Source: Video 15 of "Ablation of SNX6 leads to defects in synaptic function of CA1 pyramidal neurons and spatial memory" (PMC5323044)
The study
The authors remove SNX6 from the mouse central nervous system and study behaviour, dendritic spines, synapses and the postsynaptic scaffold protein Homer1b/c. SNX6 is known to work with retromer, a complex that sorts cargo at endosomes; VPS35 is a core retromer subunit.

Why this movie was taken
It is part of the tests of whether retromer is involved in the distribution of Homer1b/c in dendrites. Cultured mouse hippocampal neurons (no knockout stated for this movie) express mEmerald-Homer1c (green) and VPS35-6G-mCherry (red) and are filmed live by TIRF microscopy at 37°C. Three panels show the same dendrite: merge (left), Homer1c (middle), VPS35 (right). Arrowheads were added by the authors: white ones (left and right panels) refer to VPS35 signal, the yellow one (left and middle panels) to a Homer1c structure. Images were acquired at 2 frames/s; the printed clock runs from 0 to 95 s. Scale bar 1 µm. The direction of the cell body is not labelled in the frames.

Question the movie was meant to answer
How do the Homer1c and VPS35 signals in the dendrite behave over time, and how do they relate to each other?

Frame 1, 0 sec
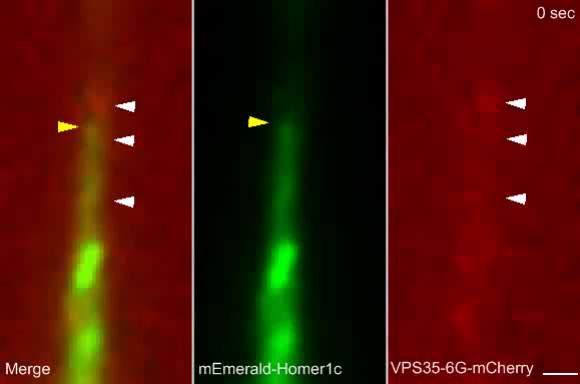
The system is a stretch of dendrite in which a postsynaptic scaffold protein and an endosomal sorting complex share the same narrow cytoplasm. Homer1c is a cytosolic protein that assembles through its coiled coil and, from other work, links Shank, group I mGluRs and IP3 receptors in the spine's postsynaptic density. VPS35 is the retromer core subunit; retromer gathers cargo on endosomes into carriers, and its partner SNX6 can connect these to dynein–dynactin. Since Homer1c has no transmembrane segment, any ride on such carriers would have to be by attachment to their cytoplasmic face. The movie probes whether Homer1c and VPS35 structures move together.

At the start, Homer1c is unevenly distributed: two dense accumulations sit close together in the shaft, perhaps synaptic or shaft scaffold clusters, and a weaker pool extends from them and fades near the marked Homer1c structure. Part of that fading could reflect the dendrite lifting out of the thin TIRF field. VPS35 forms only faint patches barely above background, as expected if few retromer-bearing endosomes lie near the membrane. The most distinct patch lies just beyond the marked Homer1c edge rather than clearly on it. One frame cannot show movement, and proximity in so thin a process is weak evidence of association.

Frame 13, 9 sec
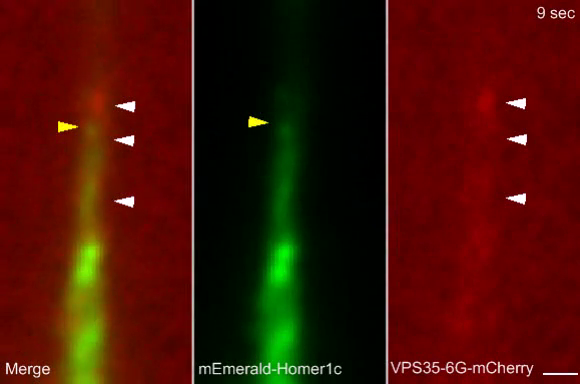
The VPS35-bearing compartment next to the marked Homer1c site stays parked, so no transport of either protein is visible yet. Its centre jitters by only about 0.1 µm while its patch flickers in place. The patch looks sharper after the first second, but so does the whole VPS35 image, so this is not evidence of retromer recruitment. It is probably a retromer-positive endosome that is tethered or paused. Motor-driven carriers commonly move at around 1 µm/s, so nine seconds of sustained travel would have carried it micrometres away. A second, weaker VPS35 patch beside the lower Homer1c accumulation fades without a traceable path, so it may have left the membrane zone or sunk into noise.

Both dense Homer1c accumulations hold their positions, as expected of anchored scaffold. At the marked edge, Homer1c now hints at a small separate spot, roughly 0.8 µm from the VPS35 patch. The two are neighbours, not overlapping, and nothing yet shows that they are coupled.

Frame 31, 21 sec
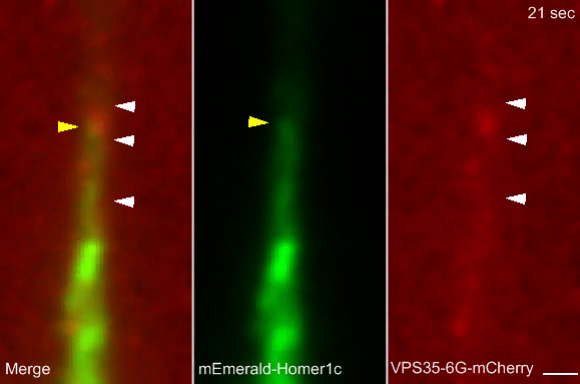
The VPS35-bearing compartment leaves its parking site and moves along the shaft to the marked Homer1c edge, while Homer1c itself stays put. The VPS35 patch holds still until about 15 s, creeps slightly, then makes most of its roughly 0.6 µm displacement between 19 and 21 s, toward the dense Homer1c accumulations. Those accumulations keep their places, so this is not dendrite drift. A pause followed by a short directed step suggests a motor engaging or escaping a tether. The average, about 0.2 µm/s even in the fast phase, is slow for sustained microtubule transport, so intermittent pulling or actin-based movement is possible. Without the soma's direction, dynein and kinesin cannot be distinguished.

VPS35 now abuts or partly overlaps the Homer1c edge, an encounter but not yet evidence of binding. The weaker VPS35 patch beside the lower accumulation is visible again near its old site, so its earlier fading was more likely flicker than departure.

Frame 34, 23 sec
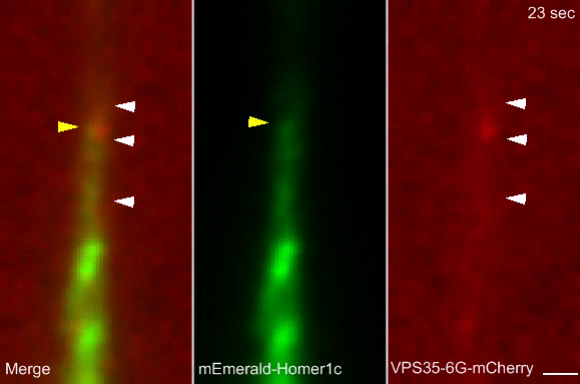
The VPS35-bearing compartment slips roughly another 0.15 µm along the shaft in the same direction and draws level with the marked Homer1c edge. Nearly all of this gain is complete by 22 s, and the patch barely moves in the following second. A lull of one second is no larger than the jitter this weak patch showed while parked, so it cannot be told from slow, continuous gliding. The consistent direction since 19 s does argue against free diffusion and fits a motor pulling against drag.

Homer1c does not follow: its faint marked edge stays in place, and the dense accumulations remain anchored. VPS35 lies about 0.15 µm to one side of the Homer1c density, close enough to touch at this resolution but not clearly coupled.

Farther along, a fainter VPS35 spot seems to shift about 0.7 µm in a second and then disappears. It could be a faster carrier leaving the TIRF zone, but two unrelated flickers are equally plausible.

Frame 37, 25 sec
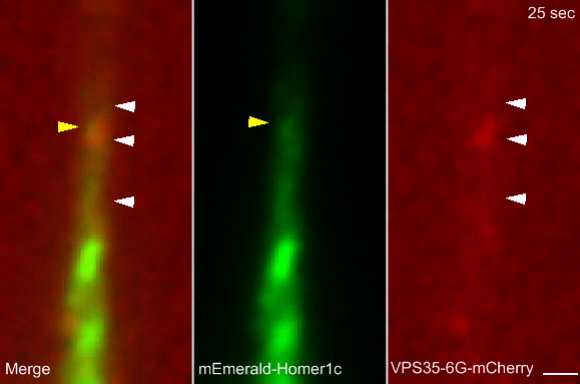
The VPS35-bearing compartment edges on by about 0.15 µm, passing the centre of the marked Homer1c density, and changes shape. Its patch is compact until about 24 s, then by 25 s is drawn out obliquely over roughly 0.6 µm, with its brighter end leading in the direction of travel and lying nearer the dendrite's midline. Retromer is known to form tubules on endosomes, so a motor may be stretching a tubule while the rest stays held. Blur from movement during the exposure, or two small carriers close together, would look the same, and one frame cannot decide.

VPS35 still partly overlaps the faint Homer1c edge because its trailing part lies beside it, but Homer1c shows no matching stretch or shift, so contact is still not coupling. The dense Homer1c accumulations remain anchored. Beside the lower one, the second VPS35 patch brightens near its earlier place, which supports a persistent compartment there.

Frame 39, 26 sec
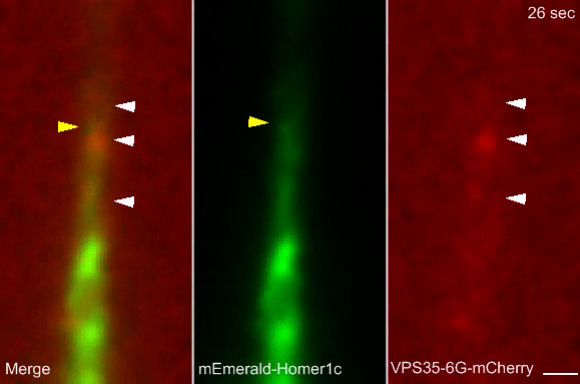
The stretched VPS35-bearing compartment gathers itself at its leading end as it moves on. Between 25 and 26 s the oblique patch loses its trailing part and becomes compact, with its centre about 0.2 µm farther along. This looks as if a held rear part released and caught up, though that part could instead have detached or left the TIRF zone.

A second, much fainter VPS35 spot appears about 1.5 µm ahead, toward the dense Homer1c accumulations. A carrier pinched off a retromer tubule could cover that distance in about a second on a microtubule motor, but no path or split is visible. A separate endosome entering the TIRF zone is equally possible.

VPS35 now lies roughly 0.35 µm past the marked Homer1c density, so overlap at that edge decreases, while Homer1c dims slightly there without moving. The dim Homer1c strand beside VPS35 is too diffuse to show whether any moved with it. The dense accumulations stay anchored, and the VPS35 patch beside the lower one dims.

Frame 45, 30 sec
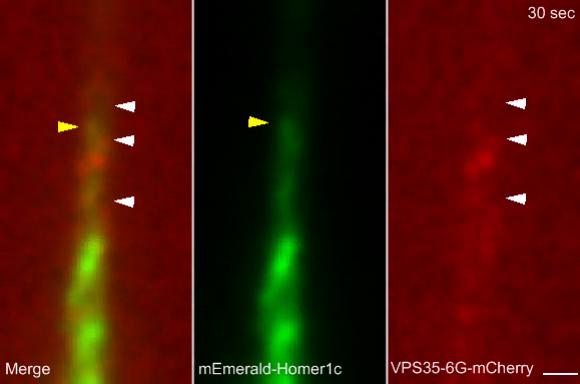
The VPS35-bearing compartment keeps moving toward the dense Homer1c accumulations, covering about 0.5 µm in 4 s at an average near 0.13 µm/s. Its second-to-second gains look uneven, but no more so than the jitter of the parked patch, so a slow continuous glide explains them as well as short steps do. The persistent direction argues for motor pulling rather than diffusion, although the speed is far below a free microtubule run. Heavy drag, a partly engaged motor or actin-based movement could each hold it down.

VPS35 stays mostly compact until 29 s, then at 30 s shows a second lobe roughly 0.4–0.5 µm away, obliquely across the shaft. The compartment may be extending a retromer tubule or starting to divide, but a separate endosome alongside it would look similar. The fainter spot seen ahead at 26 s is not visible a second later, so it gives little support to a released carrier.

The second VPS35 patch, beside the lower accumulation, starts to move as well. It creeps about 0.2 µm along the dendrite's margin in the opposite direction, away from that accumulation, so the two compartments are not being carried by one flow of the shaft. Homer1c's marked edge stays put, with VPS35 now about 0.8 µm past it, and neither encounter shows co-transport.

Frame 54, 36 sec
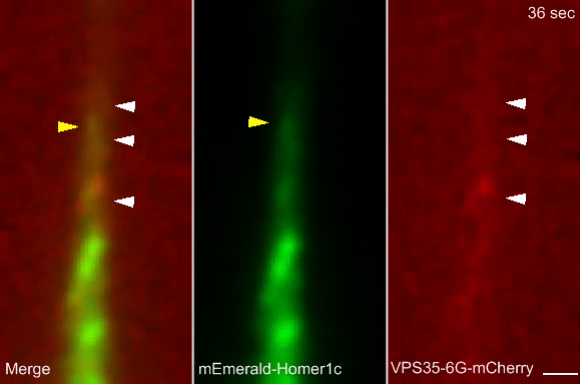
Two VPS35-bearing compartments now travel in opposite directions in the same short stretch of dendrite. The main one keeps moving toward the dense Homer1c accumulations, gaining about 0.8 µm in 6 s. Its speed stays near 0.13 µm/s, with variations no larger than its positional jitter, which fits steady pulling against drag. The weaker one, which had sat beside the lower accumulation, moves back along the dendrite's margin by about 0.4 µm and reaches a site between the two accumulations by 35–36 s. Opposed movement in one shaft rules out bulk flow or drift as the cause; dendritic microtubules of mixed polarity, or different motors, could allow it.

The second VPS35 lobe seen at 30 s is gone by 32 s, leaving one compact patch. It probably retracted or merged, or left the TIRF zone, so division now looks less likely. A weak extension appears ahead again at 36 s, perhaps a transient tubule, but it is near background.

Homer1c accompanies neither. A faint density in the strand now lies beside the main VPS35 patch, but it was already there at 30 s, so VPS35 has simply reached it. The marked edge and the accumulations shift back by only about 0.1 µm, far less than either compartment moves.

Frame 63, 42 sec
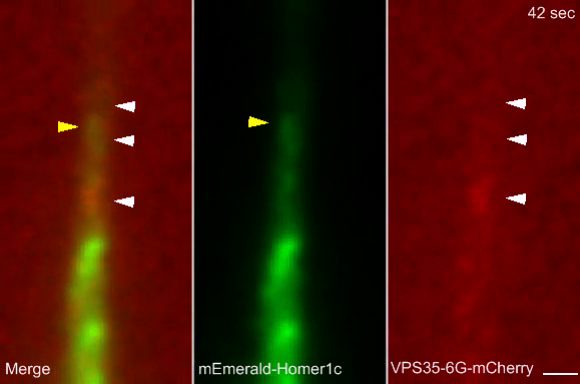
The VPS35-bearing compartment slows to a halt as it nears the dense Homer1c accumulations. It gains about 0.3 µm by 39 s, close to its earlier speed, then adds less than 0.1 µm by 41 s while drifting slightly toward the midline of the shaft. A tether, crowding or weaker motor engagement could explain this. It is still about 1 µm short of the nearer accumulation, so direct contact with the visible scaffold is unlikely to be what is slowing it.

At 42 s the compact patch becomes drawn out along the shaft, mostly backward. This may be a held rear part or a retromer tubule, but it appears in a single frame and does not establish a reversal.

Homer1c shows no matching advance: the faint density that lay beside VPS35 at 36 s persists in the strand and is now about 0.4 µm behind it, so VPS35 passed existing Homer1c rather than carrying it. The marked edge persists faintly, and the dense accumulations stay anchored. The weaker VPS35 compartment stays, flickering, between the two accumulations.

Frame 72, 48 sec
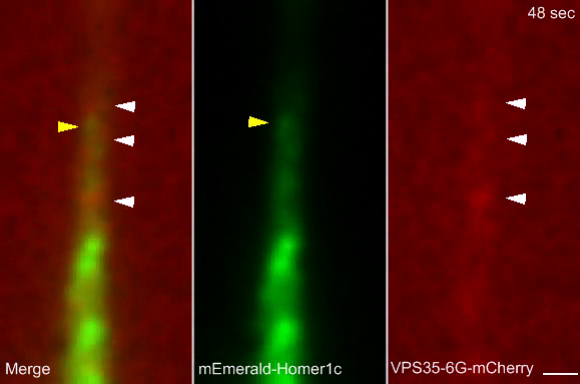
The VPS35-bearing compartment stops: after about 20 s of slow, one-way advance it parks roughly 1 µm short of the nearer dense Homer1c accumulation and makes no clear net progress through 48 s. The stretch seen at 42 s is gone by 43 s, when the patch is more compact again in nearly the same place. It was therefore a brief deformation or flicker, not a reversal or a lasting tubule.

The motor has probably disengaged or is being resisted by a tether, but the frames cannot separate these. VPS35 also becomes weaker and less sharply bounded, fading and partly recovering between 45 and 48 s. The compartment may be shifting in depth within the TIRF field; retromer release or bleaching could contribute.

Homer1c keeps its layout, with its marked edge faint but in place and the dense accumulations anchored. VPS35 now lies about 2 µm past that edge without Homer1c visibly following. The weaker VPS35 compartment, now between the two accumulations, only flickers.

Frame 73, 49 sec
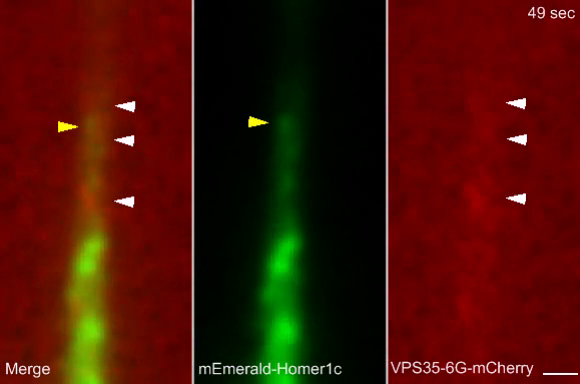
The VPS35-bearing compartment stays parked about 1 µm short of the nearer Homer1c accumulation, with no clear progress along the shaft in this second. VPS35 looks more spread out, and its centre lies perhaps 0.1 µm toward one side of the shaft. That is within the flicker of the preceding seconds, so it probably reflects a stalled endosome jiggling on a tether or shifting in depth, rather than a new motor step or retromer release.

Homer1c keeps the same layout, with the faint marked edge in place and both dense accumulations anchored. Those accumulations look slightly more VPS35-tinted in the merge, but VPS35 alone shows no new compact patch on the nearer one, so this is not evidence of retromer arriving there. The pause continues without visible coupling. The weaker VPS35 compartment between the accumulations remains a diffuse, flickering patch.

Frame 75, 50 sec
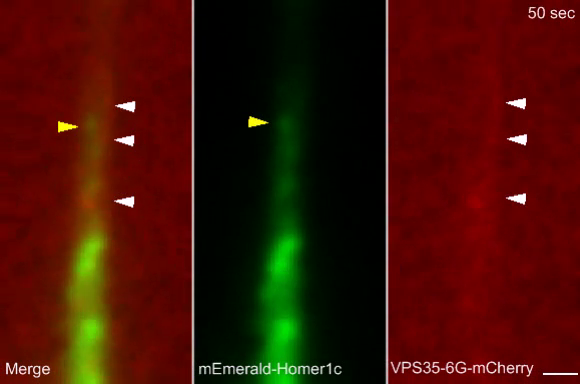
The VPS35-bearing compartment remains parked about 1 µm short of the nearer Homer1c accumulation, so the stall that began in the early 40s continues. Its patch shrinks by 50 s to a small, compact spot within its earlier outline, with no displacement along the shaft. This fits a tethered endosome, or one whose motor is disengaged, settling in depth or rounding up. The background texture of the whole VPS35 image changes at the same moment, so the shrinkage is not good evidence for retromer release or for a carrier budding off.

VPS35 between the accumulations also blurs almost into the diffuse shaft signal, and the same caution applies. Homer1c keeps its marked edge, its weak strand and both dense accumulations in place. The faint Homer1c next to the parked VPS35 does not move either, so their proximity during a stall cannot test whether they are coupled.

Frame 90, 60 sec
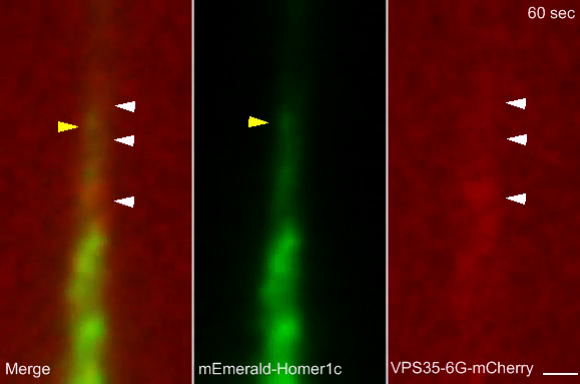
The VPS35-bearing compartment stays about 1 µm from the nearer Homer1c accumulation but slips back a little instead of resuming travel. From about 53 s its centre moves toward the marked Homer1c edge and by 57–60 s sits almost 0.3 µm behind its earlier parking position, beyond its second-to-second jitter. Roughly 0.1 µm of this is shared by the marked edge and the nearer accumulation, so part of it is a slow slide of the dendrite itself. The remaining 0.15 µm or so fits an endosome relaxing on a loose tether, or weak pulling in the reverse direction. Its patch stretches briefly along the shaft at 55 s and is broad by 58–60 s, so the shrinkage at 50 s was transient, not lasting retromer loss.

At the margin between the dense accumulations, the second VPS35 patch reappears by 55 s, is clear at 57–58 s, then fades. It probably marks a persistent compartment shifting in depth, since no path links it to the parked one.

Homer1c keeps its layout but dims somewhat in the accumulations by 60 s, probably mainly from bleaching. No Homer1c structure follows VPS35's local movements.

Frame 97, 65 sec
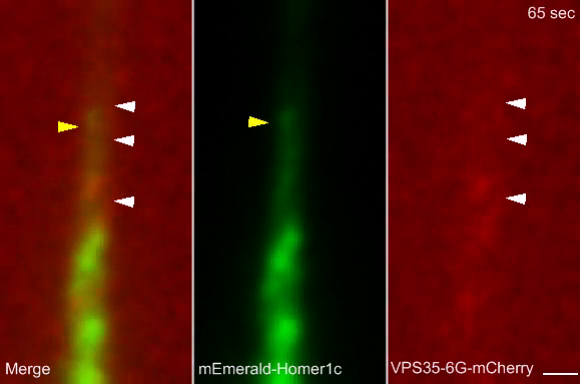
The VPS35-bearing compartment slips a little farther back without resuming travel. It rocks by less than 0.1 µm toward the nearer dense Homer1c accumulation at 61 s, then settles about 0.2 µm behind its 60 s position by 65 s, smaller and more compact. Homer1c features shift the same way by less than 0.1 µm, so slow sliding of the dendrite explains only part of it. Together with the preceding seconds this is a gradual backward creep, far slower than the earlier run. It fits an endosome relaxing on a loose tether, or weak opposing motor pulls, better than renewed directed transport.

Near the marked Homer1c edge, faint VPS35 appears around 62–63 s and is gone by 65 s. No path connects it to the parked compartment, so it is weak evidence for a new carrier. VPS35 between the dense accumulations becomes visible again near its recent site, supporting a compartment that persists there.

Homer1c keeps its marked edge, which looks slightly more distinct. The accumulations regain a little brightness after their 60 s dip but stay well below their starting level, so small focus fluctuations are riding on steady bleaching. No Homer1c structure shares VPS35's rocking.

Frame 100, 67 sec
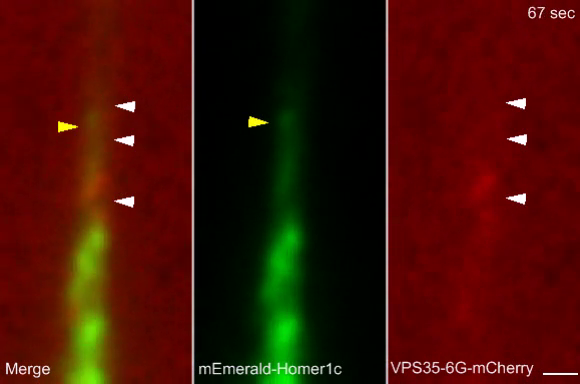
The VPS35-bearing compartment stays held at its parking site but changes shape, so the stall continues without new transport. The patch is roughly compact through 66 s, then by 67 s is drawn out obliquely across the shaft over about 0.6 µm. Its brighter end points backward and toward one margin, moving the centre only 0.1–0.2 µm, within the earlier rocking. A motor may be pulling on one part, perhaps a retromer tubule, while a tether holds the rest. Rotation of an elongated endosome or a second small carrier beside it would look similar, and the shape appears in only one frame.

Weak VPS35 signal between this compartment and the nearer Homer1c accumulation thins without a moving front, so it is more likely diffuse shaft protein than an outgoing carrier. VPS35 between the dense accumulations fades again in place.

Homer1c keeps its faint marked edge and both accumulations anchored. The strand beside VPS35 shows no matching stretch, so coupling remains unsupported.

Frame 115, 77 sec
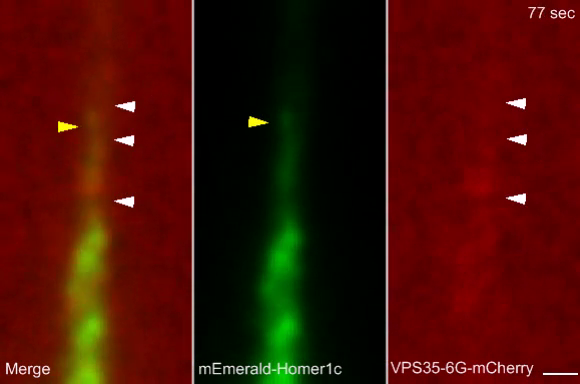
The VPS35-bearing compartment stays held at its parking site, so the stall has now lasted about 35 s, longer than the slow advance before it. The backward creep has stopped too. The oblique stretch seen at 67 s shortens over the next few seconds. At 71 s VPS35 is drawn out along the shaft, slightly toward the dense Homer1c accumulations, but it gathers again near the same place by 73 s and is broad and weak at 77 s. These changes shift its centre by only about 0.2 µm and leave no net displacement. They fit a tethered endosome rocking or briefly deforming under weak motor pulls, not renewed transport or division.

At the margin between the accumulations, VPS35 reappears as a compact spot at 69 s, weakens in place by 73 s and is diffuse at 77 s. Its return to the same site again supports a compartment that is now resident there and moving in depth.

Homer1c keeps its place; its marked edge and strand dim slightly, probably from bleaching or focus. Nothing in Homer1c mirrors the VPS35 changes.

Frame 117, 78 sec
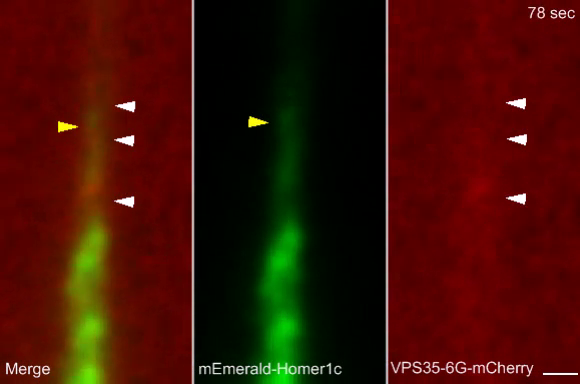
The VPS35-bearing compartment stays held at its parking site, with no renewed transport in this second. Its broad patch becomes a smaller, slightly oblique spot, centred only 0.1–0.2 µm nearer the dense Homer1c accumulations and still about 1 µm short of them. That shift is no larger than the earlier rocking, so a tethered endosome turning, settling in depth or being tugged briefly explains it as well as a motor step does. The background texture of the VPS35 image changes at the same moment, so the smaller patch is not good evidence for retromer release or budding.

VPS35 between the accumulations fades into the diffuse shaft signal without a path, in keeping with its earlier flicker. Homer1c keeps both accumulations and its faint strand in place, and its marked edge only blurs slightly. Nothing in Homer1c accompanies the small VPS35 shift, so coupling remains unsupported.

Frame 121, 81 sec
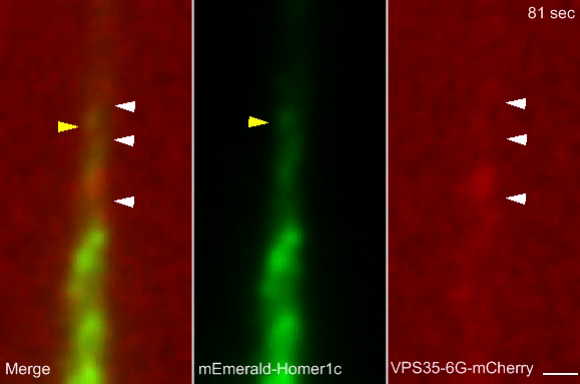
The VPS35-bearing compartment is still held at its parking site and again rocks rather than travels. Its patch stays in place through 79 s and weakens at 80 s. By 81 s it is brighter, drawn out along the shaft, and centred about 0.2 µm back toward the marked Homer1c edge, which undoes the small forward shift seen at 78 s. This fits a tethered endosome tugged briefly or returning closer to the membrane, and the recovered signal argues against lasting retromer loss at 78 s.

Ahead of it, weak VPS35 along the shaft margin reaches toward the nearer dense Homer1c accumulation at 80–81 s. A thin retromer tubule is possible, but the signal is near background and has no advancing tip, so diffuse shaft protein is as likely. VPS35 between the accumulations reappears faintly near its old site.

Homer1c's marked edge and both accumulations look slightly sharper but do not move, probably a small focus change. Nothing in Homer1c follows the backward VPS35 shift.

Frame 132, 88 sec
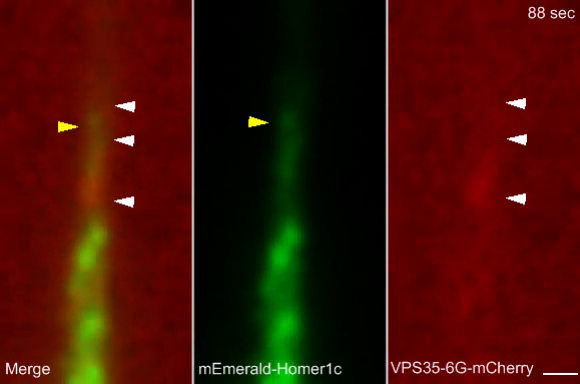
The VPS35-bearing compartment stays at its parking site, so the stall has now lasted more than 45 s, still without a second run of transport. Its patch weakens to a small spot at 82–83 s, broadens across the shaft at 85 s and gathers again by 87 s. At 88 s it is drawn out obliquely over about 1 µm, trailing back toward the marked Homer1c edge. The orientation changes each time while the centre shifts by only 0.1–0.2 µm. This fits an elongated endosome turning on a tether, or weak opposing motor pulls, better than a retromer tubule growing steadily in one direction.

The weak VPS35 ahead of it also comes and goes without an advancing tip, which makes the tubule considered at 81 s less likely. VPS35 at the margin between the accumulations is compact at 85 s, then fades in place, again like a resident compartment.

Homer1c keeps its faint marked edge, strand and both accumulations in place, and none of it follows the VPS35 reshaping.

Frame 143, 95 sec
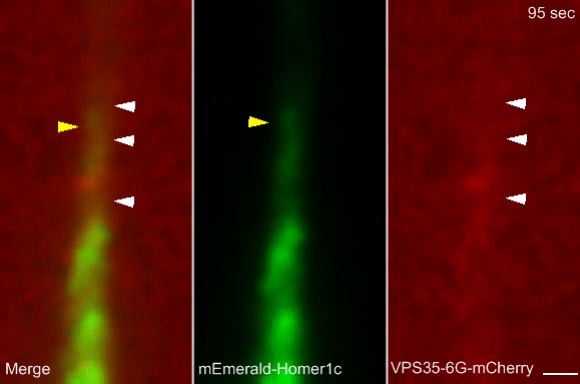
The VPS35-bearing compartment ends the movie still held near its parking site, more than 50 s after its only sustained run, so the arrest outlasts that run at least twofold. The oblique tail seen at 88 s is gone by 89 s, so it was no lasting tubule. VPS35 then broadens and weakens through 93 s and regains a small compact spot at 94–95 s, about 0.1 µm from where it was. Its recovery fits a tethered endosome turning or shifting in depth, rather than lasting retromer loss. The faint VPS35 between the accumulations again flickers without a path.

Homer1c keeps its layout, but over the whole movie its marked edge and both accumulations have slid back together by about 0.4–0.5 µm while dimming by roughly a third, as slow movement of the dendrite plus bleaching would produce. VPS35 ran about 2.8 µm the other way, then gave back about 0.5 µm, half of it shared with this slide. It passed a Homer1c site that stayed behind, and no Homer1c excess travelled with it. This dendrite therefore shows an encounter without visible co-transport, though a very faint Homer1c load could be missed, and a single encounter cannot exclude coupling elsewhere.

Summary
Retromer sorts cargo on endosomes that motors can move along the dendrite, while Homer1c assembles into postsynaptic scaffold. Here VPS35 marks two probable endosomes that move independently of Homer1c. The brighter one is parked about 0.8 µm beyond the marked Homer1c edge until 15 s, shifts about 0.15 µm at 16 s and sets off at 19 s. It draws level with that edge at 22–23 s, then glides at a nearly constant 0.12 µm/s until about 39 s and stops roughly 1 µm short of the nearer dense Homer1c accumulation, 2.8 µm from its start. It stays there to 95 s, flickering and changing shape. Between about 50 and 65 s it also slips back by roughly 0.5 µm, more than half of it relative to Homer1c. The weaker one leaves the lower accumulation at about 25 s, moves about 0.6 µm the opposite way by 36 s, then flickers between the two accumulations.

Opposed runs in one shaft point to local pulling rather than flow or drift. The speed is slow for a microtubule motor, so drag, a weakly engaged motor or an actin-based motor are possible; the unevenness of the run is no larger than positional noise, so stop-and-go stepping is not shown. Homer1c's marked edge and both accumulations slide together by 0.4–0.5 µm, opposite to the main run, and dim by about a third. That is most simply slow movement of the dendrite plus bleaching.

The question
VPS35 travels along the shaft, whereas Homer1c shows no matching transport; the two meet and separate. By 49 s VPS35 is about 2.2 µm past the marked edge, which stays behind, and it also passes a faint Homer1c density in the strand without taking it along. No Homer1c excess accompanies VPS35 during its run; a moving spot of about 7% of the local strand signal would have stood out.

The movie answers clearly for this marked pair, but only partly for the general question. It shows one sustained VPS35 run, one shorter one and one dendrite. VPS35 is close to background, and retromer's function was not perturbed. SNX5 and SNX6 can bind the dynactin subunit p150Glued (PMC2714578), but neither SNX6 nor a motor is labelled here.

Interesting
1. Two VPS35 compartments move toward each other in the same few micrometres of shaft, overlapping in time at 25–36 s (high confidence in the main run, moderate in the weaker one). Mixed-polarity microtubules or different motors could explain it. Labelled microtubules with dynein, kinesin or myosin inhibition would separate these.

2. The brighter VPS35 compartment stalls for over 50 s near dense scaffold, keeping within about 0.3 µm of one place relative to Homer1c. In other hippocampal neurons, actin patches at shaft synapses and spine bases, most of them Homer1-positive, stall lysosomes, and myosin Va acts as a tether (PMC6669925). A similar trap is possible here (low confidence, since actin is not labelled). An actin probe, and latrunculin or myosin V inhibition, would test it.

3. The nearer Homer1c accumulation keeps its length of about 1.3 µm while dimming and changing its internal pattern. Its approach to VPS35 is shared by the other Homer1c structures, so scaffold growth toward the endosome is not supported (moderate to high confidence). A membrane fill and Homer1c FRAP would separate exchange from bleaching and movement.

